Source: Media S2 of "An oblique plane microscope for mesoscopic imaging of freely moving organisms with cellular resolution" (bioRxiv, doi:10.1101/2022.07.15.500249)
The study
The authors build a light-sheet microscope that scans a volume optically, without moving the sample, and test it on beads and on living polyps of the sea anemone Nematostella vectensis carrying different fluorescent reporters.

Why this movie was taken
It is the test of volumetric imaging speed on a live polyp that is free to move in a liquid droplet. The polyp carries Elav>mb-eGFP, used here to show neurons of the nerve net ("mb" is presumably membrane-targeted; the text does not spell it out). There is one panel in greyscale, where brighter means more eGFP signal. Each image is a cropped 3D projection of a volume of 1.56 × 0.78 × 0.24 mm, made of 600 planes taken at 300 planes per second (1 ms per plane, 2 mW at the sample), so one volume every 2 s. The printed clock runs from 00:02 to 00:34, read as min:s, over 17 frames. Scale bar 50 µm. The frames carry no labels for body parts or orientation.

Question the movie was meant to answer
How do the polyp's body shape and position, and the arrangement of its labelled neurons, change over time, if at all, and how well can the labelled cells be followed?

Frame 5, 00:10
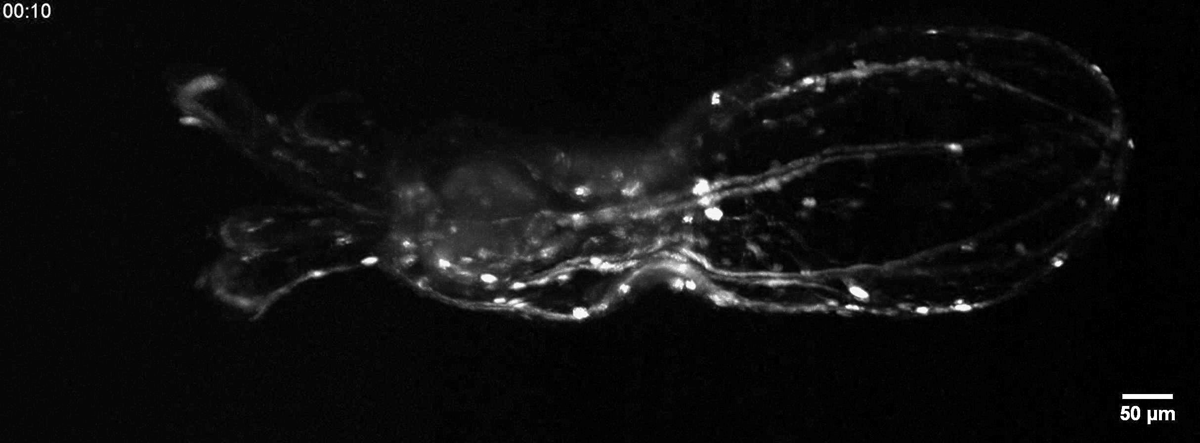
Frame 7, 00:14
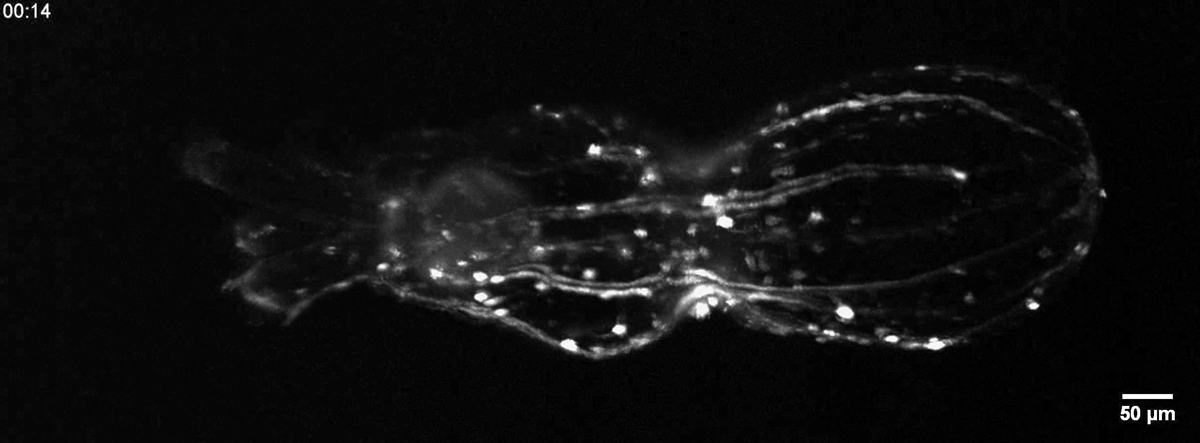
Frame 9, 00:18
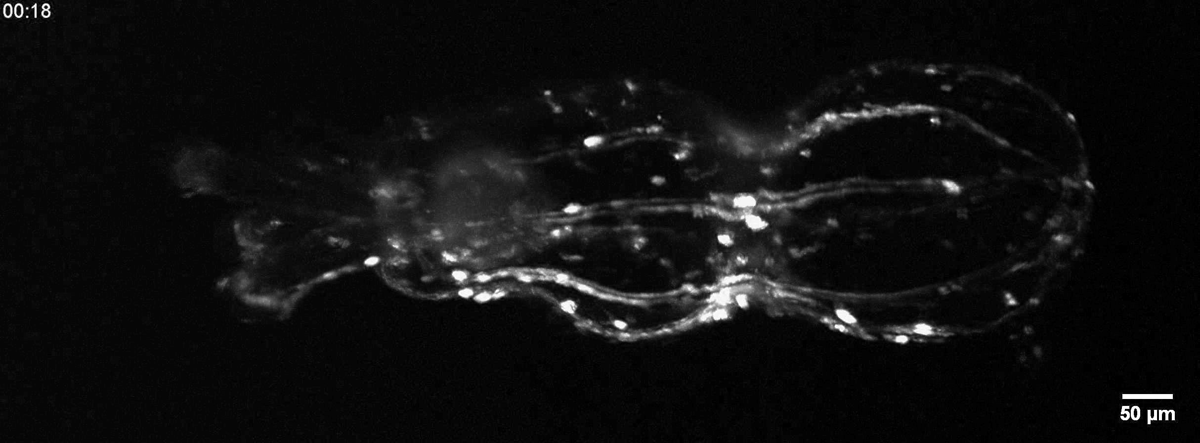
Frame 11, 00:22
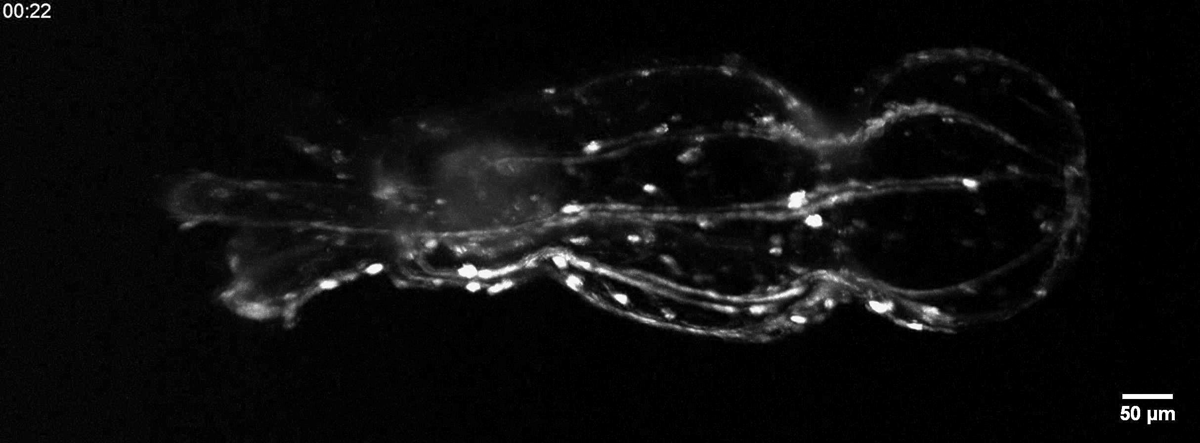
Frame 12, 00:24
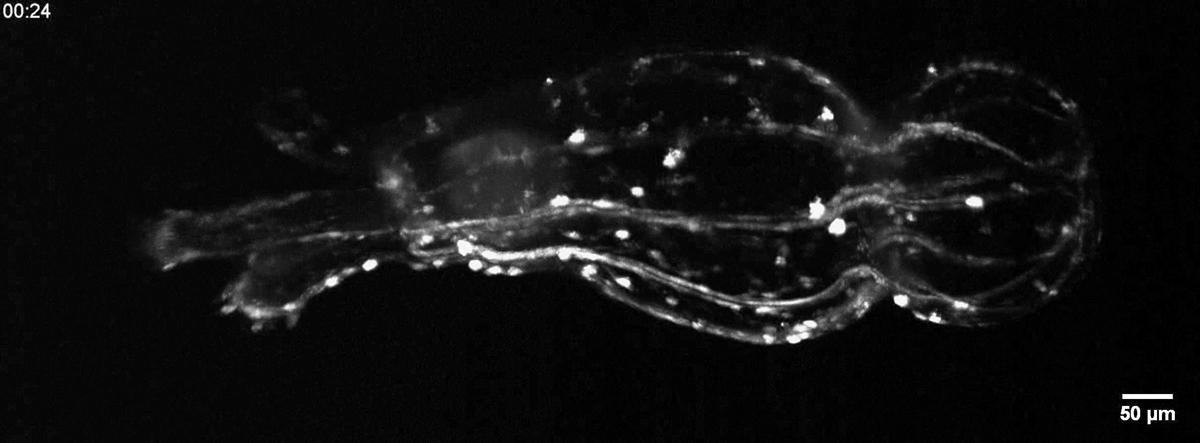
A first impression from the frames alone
The wall seems to shorten axially inside the travelling waist, then over-stretches behind it. Seen: by eye, the body-axis separation of the two large somata falls to roughly 10 µm as the waist reaches them (00:14-00:18). It rises to roughly 35 µm once the waist is past (00:28-00:32), from roughly 20 µm at 00:02. Established: ring muscle acting alone on nearly incompressible tissue should lengthen or thicken the wall, not shorten it along the axis. Inference: longitudinal muscle may co-contract locally with ring muscle and relax behind the wave, so the wave would be a two-muscle event with a thickened contracting zone. Caveats: two cells are a small strain gauge, they may lie in different layers, and wall tilt or rolling can change the projected spacing.

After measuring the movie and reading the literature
Anemone wall lengthens behind a travelling body squeeze
In one sea anemone polyp and one wave, the body wall does not shorten specially inside a travelling ring-shaped squeeze, but it lengthens about two- to three-fold along the body in a band up to roughly 100-150 µm behind it; whether muscle relaxation or fluid pressure causes this is untested.

A Nematostella polyp passes a ring-like constriction from near its mouth towards its foot. The first reader saw two bright nerve-cell bodies draw together as the constriction reached them and move far apart afterwards, and proposed that lengthwise muscle contracts together with ring muscle inside the constriction and relaxes behind it.

The first half of that idea does not hold up. The pair's spacing is as reported, about 20, then 10, then 35 µm, but it had closed to 12 µm before the constriction arrived. Of four pairs measured both just ahead of the waist and in it, two shorten further and two do not. An automatic test that matched 43-128 bright spots per step, without the hand tracks, finds the wall shortening no faster within 15 µm of the waist (-0.029 ± 0.032 log units per 2 s) than ahead of it (-0.03 to -0.06). Even the slow shortening ahead is weak in the hand tracks alone.

The second half is strong for this wave. Between 15 and 100 µm behind the waist, 20 of 20 step medians show lengthening, about 0.15 log units per 2 s; beyond 150 µm there is none. Of 30 hand-tracked pairs drawn from 9 cells, 29 are more than 1.2 times longer once passed; the exception is F-M, and the neighbouring pair D-F also hardly changes. Six adjacent pairs in two sectors lengthen 1.6- to 3.5-fold, three of them without a record from before the waist. The stretch moves in sequence: D-E finishes by frame 10, while E-A starts after frame 9. Spacing then settles to a plateau, so over-stretch beyond rest length is not shown.

Wall tilt would have to reach about 72° to mimic a threefold change, against flanks of mostly 30-42°, and scan-time correction leaves the ratios.

What causes the lengthening is untested. Ring and lengthwise muscles both lie in the column. Lengthwise muscle held short until the ring squeeze passes and then released would fit. So would passive stretching as displaced fluid fills the oral chamber. These movies carry no muscle or calcium signal and no unprojected volumes, so I hold the two about equally likely.

The paper calls this a peristaltic wave and shows it in Fig. 5 without measuring strain. The nearest paper I read describes Nematostella peristalsis as radial waves moving aborally; what remains new is the measured stretch band behind one such wave. Lengthwise contraction leading ring contraction is known in vertebrate gut. All this rests on one animal and one wave; the only other movie has none.

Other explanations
1. Passive hydraulics: displaced fluid distends the oral chamber and stretches its wall, and the emptying aboral wall recoils, without timed longitudinal muscle release. FOR: lengthening coincides with chamber widening by eye and ends in a plateau. AGAINST: stretch is a local band, zero beyond 150 µm behind, and D-E stops before E-A starts; but a wall held short only until the waist passes would also give this. About 0.45; not separable from active release here. 2. Projection or tilt as the main cause: needs about 72° against mostly 30-42° flanks, and D-F stays nearly constant; about 0.04. It can explain the small 10-versus-12 µm dip. 3. Rolling or different layers for A-B: real for two cells, but the same sign appears in the automatic test over 43-128 matched blobs per step; less than 0.05. 4. Scan-time distortion: at most 10 µm; less than 0.02. 5. Tracking swaps: E before frame 9 is weakest; the automatic test used no hand tracks; less than 0.03.

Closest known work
NEAREST, passages read: PMC6825365 defines Nematostella peristalsis as radial contractions propagating aborally from a pinch, reduced by mecamylamine. Same behaviour and direction; it scores contractions as present or absent and I saw no axial strain. Left as new: a measured axial stretch band trailing the waist in one wave. Others with passages read: PMC4088927, anatomy of column ring, parietal and retractor muscles; PMC13089338, Nematostella muscular hydraulics with mesoglea as elastic antagonist, no wave strain seen; PMC10703907, mouse gut, where longitudinal contraction peaks ahead of circular, citing human oesophagus where it precedes and outlasts circular. Search hits only, not opened: PMC4756108, PMC12618367. Batham and Pantin's Metridium work is recalled, not opened: a lead only, and it may already cover the muscle sequence.

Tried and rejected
Waist-specific axial minimum: tested by pair bins and automatic matching; not supported. Automatic waist from thresholded body width: failed on the dim upper edge and late frames; eye readings used, shifted ±20 µm as a check. Local-tract projection of A-B: noisy ridge fit, but it moves the minimum before the waist. Lower-edge dent as waist: mostly within about 40 µm of the eye reading, worse in frames 15-17. Circumferential strain and thickness not measured: no volumes. Ten searches found no report of axial wall strain in an anemone peristaltic wave; open-access coverage only.

